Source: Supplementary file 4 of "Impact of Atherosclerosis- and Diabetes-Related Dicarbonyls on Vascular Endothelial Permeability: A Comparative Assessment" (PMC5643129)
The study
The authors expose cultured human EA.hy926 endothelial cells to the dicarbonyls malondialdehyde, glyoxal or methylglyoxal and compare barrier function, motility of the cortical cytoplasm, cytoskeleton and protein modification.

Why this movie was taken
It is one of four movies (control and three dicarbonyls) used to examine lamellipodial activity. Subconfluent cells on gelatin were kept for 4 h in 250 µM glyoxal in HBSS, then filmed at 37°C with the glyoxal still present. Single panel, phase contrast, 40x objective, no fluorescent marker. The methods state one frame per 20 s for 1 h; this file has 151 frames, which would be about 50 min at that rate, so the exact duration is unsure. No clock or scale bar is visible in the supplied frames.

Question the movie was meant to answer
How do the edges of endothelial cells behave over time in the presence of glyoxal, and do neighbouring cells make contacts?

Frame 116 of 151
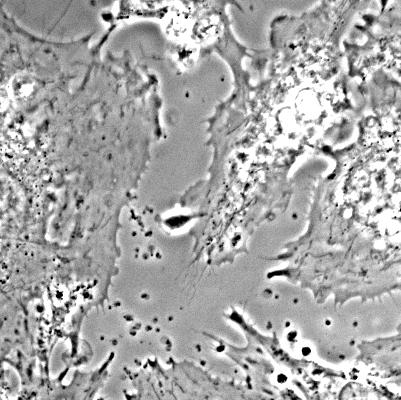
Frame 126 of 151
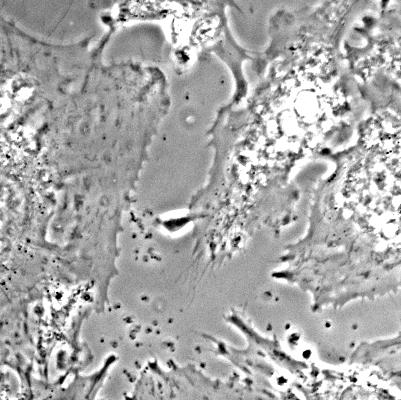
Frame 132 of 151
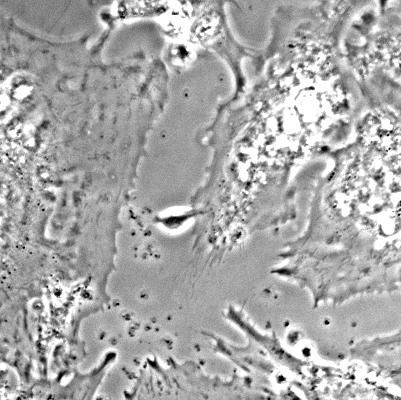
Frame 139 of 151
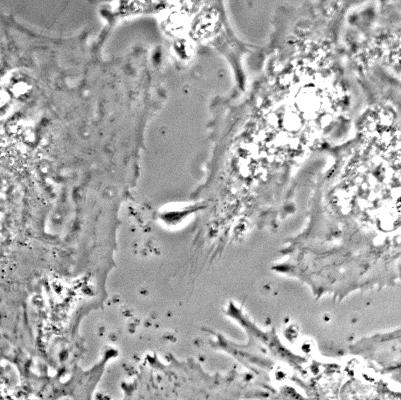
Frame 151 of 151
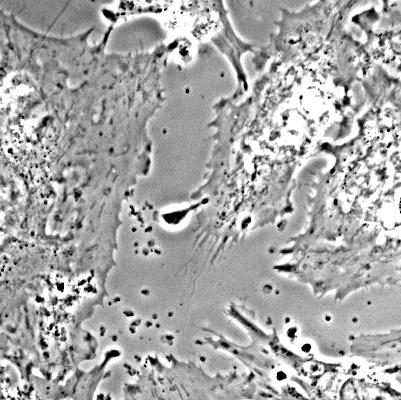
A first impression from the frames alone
The central cell's sheet crosses the pocket but stops short, leaving a narrow channel that follows the neighbour's contour. Seen: the sheet covers much of the pocket between about 108 and 126, then stalls. From 125 to 151 a curved channel remains, of fairly similar width along much of its length, while the neighbour sends no matching sheet. Ordinary contact inhibition requires touch, yet no broad contact is visible. Inference: unseen thin filopodia or sheets could already touch, the neighbour may have altered the gelatin there, or the sheet may simply have run out of membrane or adhesion. The match to the neighbour's outline makes a neighbour-dependent stop worth testing.

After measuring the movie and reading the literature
A cell sheet advanced, stopped, then edged back
A thin sheet from one blood-vessel lining cell spread towards its neighbour, stopped about three micrometres short and edged back slightly, and two other sheets in the same film also stopped and drew back with no cell close by, so the stop does not by itself show that the neighbour was sensed.

What cannot be tested comes first: the file has no membrane or junction label, no ablation, and it ends at frame 151. Why the sheet stops is therefore inference from one event.

The event is real. A thin, ruffling sheet leaves the central cell's flank at about frame 100, crosses much of the pocket by about frame 125 and leaves a curved bare strip beside the neighbour. Drift is small over this period and the strip is clear in the sharp last frames.

Two parts of the description do not hold. The sheet does not simply stall: in 4 of 5 tracked rows it peaks at frames 124-130 and then edges back 3-6 pixels, roughly 1 micrometre; in the fifth it barely moves. The strip widens by 2.5 pixels, only just beyond tracing error. Nor does the front follow the neighbour's outline in any special way. Strip width varies about twofold, and a straight line fits the outline better at frame 126 and equally at frame 151. The neighbour's wall was also moving away at mid-height before the sheet came near.

The useful comparison lies in the same movie. Two of two tracked sheets facing open gelatin also advance, stop and withdraw, with the opposite cell about 58 and 95 pixels away. Stopping needs no close neighbour. In the untreated control one sheet leaves a similar curved channel for a time and another closes almost completely onto its neighbour. A thin strip persists in methylglyoxal. In malondialdehyde, gaps persist but no sheet enters them.

One measurement goes against me. The pocket sheet withdraws less than the open-facing sheets (1-6 against mostly 8-16 pixels) and does not re-advance, whereas the left sheet does by the end. A weak neighbour effect is therefore possible. Debris 3-5 pixels from dents in the front may also have shaped the pause, and a faint line spanning the strip, present before the sheet arrived, may be a strand or a mark.

I keep ordinary protrusion and withdrawal as the best account, at about 75%. The paper states that these cells form and retract lamellipodia, make stable or transient contacts and leave unclosed gaps, and that glyoxal leaves activity near control; Figure 3 contains this pocket without comment. Endothelial protrusion, withdrawal and gap closure are well described (nearest paper PMC4320108; also). Nothing new is shown beyond the description of one channel.

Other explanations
These are not exclusive.
A. Debris or adhesion pinning sets where the front pauses: about 30% as a contributor. FOR: dents lie 3-5 px from two debris marks, and one mark moves back with the front. AGAINST: the front also stops where no debris is seen, at y=186-192.
B. Contact inhibition through thin unresolved processes: about 12%. FOR: a dark line crosses the channel; the withdrawal is smaller than in open-facing sheets. AGAINST: that line predates the sheet and may be a substrate mark; 2 of 2 open-facing sheets stop too.
C. Contact-free sensing or altered gelatin near the neighbour: about 5%. FOR: the small withdrawal only. AGAINST: no contour match beyond a straight line, the neighbour retracts independently, and 1 control sheet closes onto its neighbour.
D. Focus or halo artefact: about 3%. The channel persists in the sharp frames 147-151.
E. Glyoxal-specific defect: about 3%. AGAINST: a like channel occurs in untreated control; GO speed is similar to control in Fig 4.

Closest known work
Nearest: PMC4320108 (opened in passages): endothelial lamellipodia protrude and withdraw, measured by kymograph, and close gaps selectively; differs in HUVEC, GFP-actin and mostly confluent layers.
PMC5643129 (source, opened in passages): same cells, extension and retraction, transient contacts and unclosed gaps; this channel not described.
PMC4167701 (opened in passages): fibroblast protrusion-retraction cycles of about 1.3 um with retraction attributed to myosin II; faster cycle (about 1 min).
PMC7815704 (opened in passages): intermittent lamellipodia that overlap neighbours and close gaps; no overlap seen here.
PMC4509518 (listing only, not opened): contact inhibition of locomotion.
What is left as new: only the description of this single channel, with no new behaviour shown.

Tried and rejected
Row-by-row gradient tracking: fouled by debris and jumped on the left sheet, so it was replaced by a continuity-constrained tracker. Thin line as proof of contact: rejected, it predates the sheet. Contour-following as a neighbour cue: failed the straight-line comparison, with jitter. The control free-edge kymograph has one failed drift estimate near f17 and is used only qualitatively. Searches for stopping without contact returned no matching case among the listings.

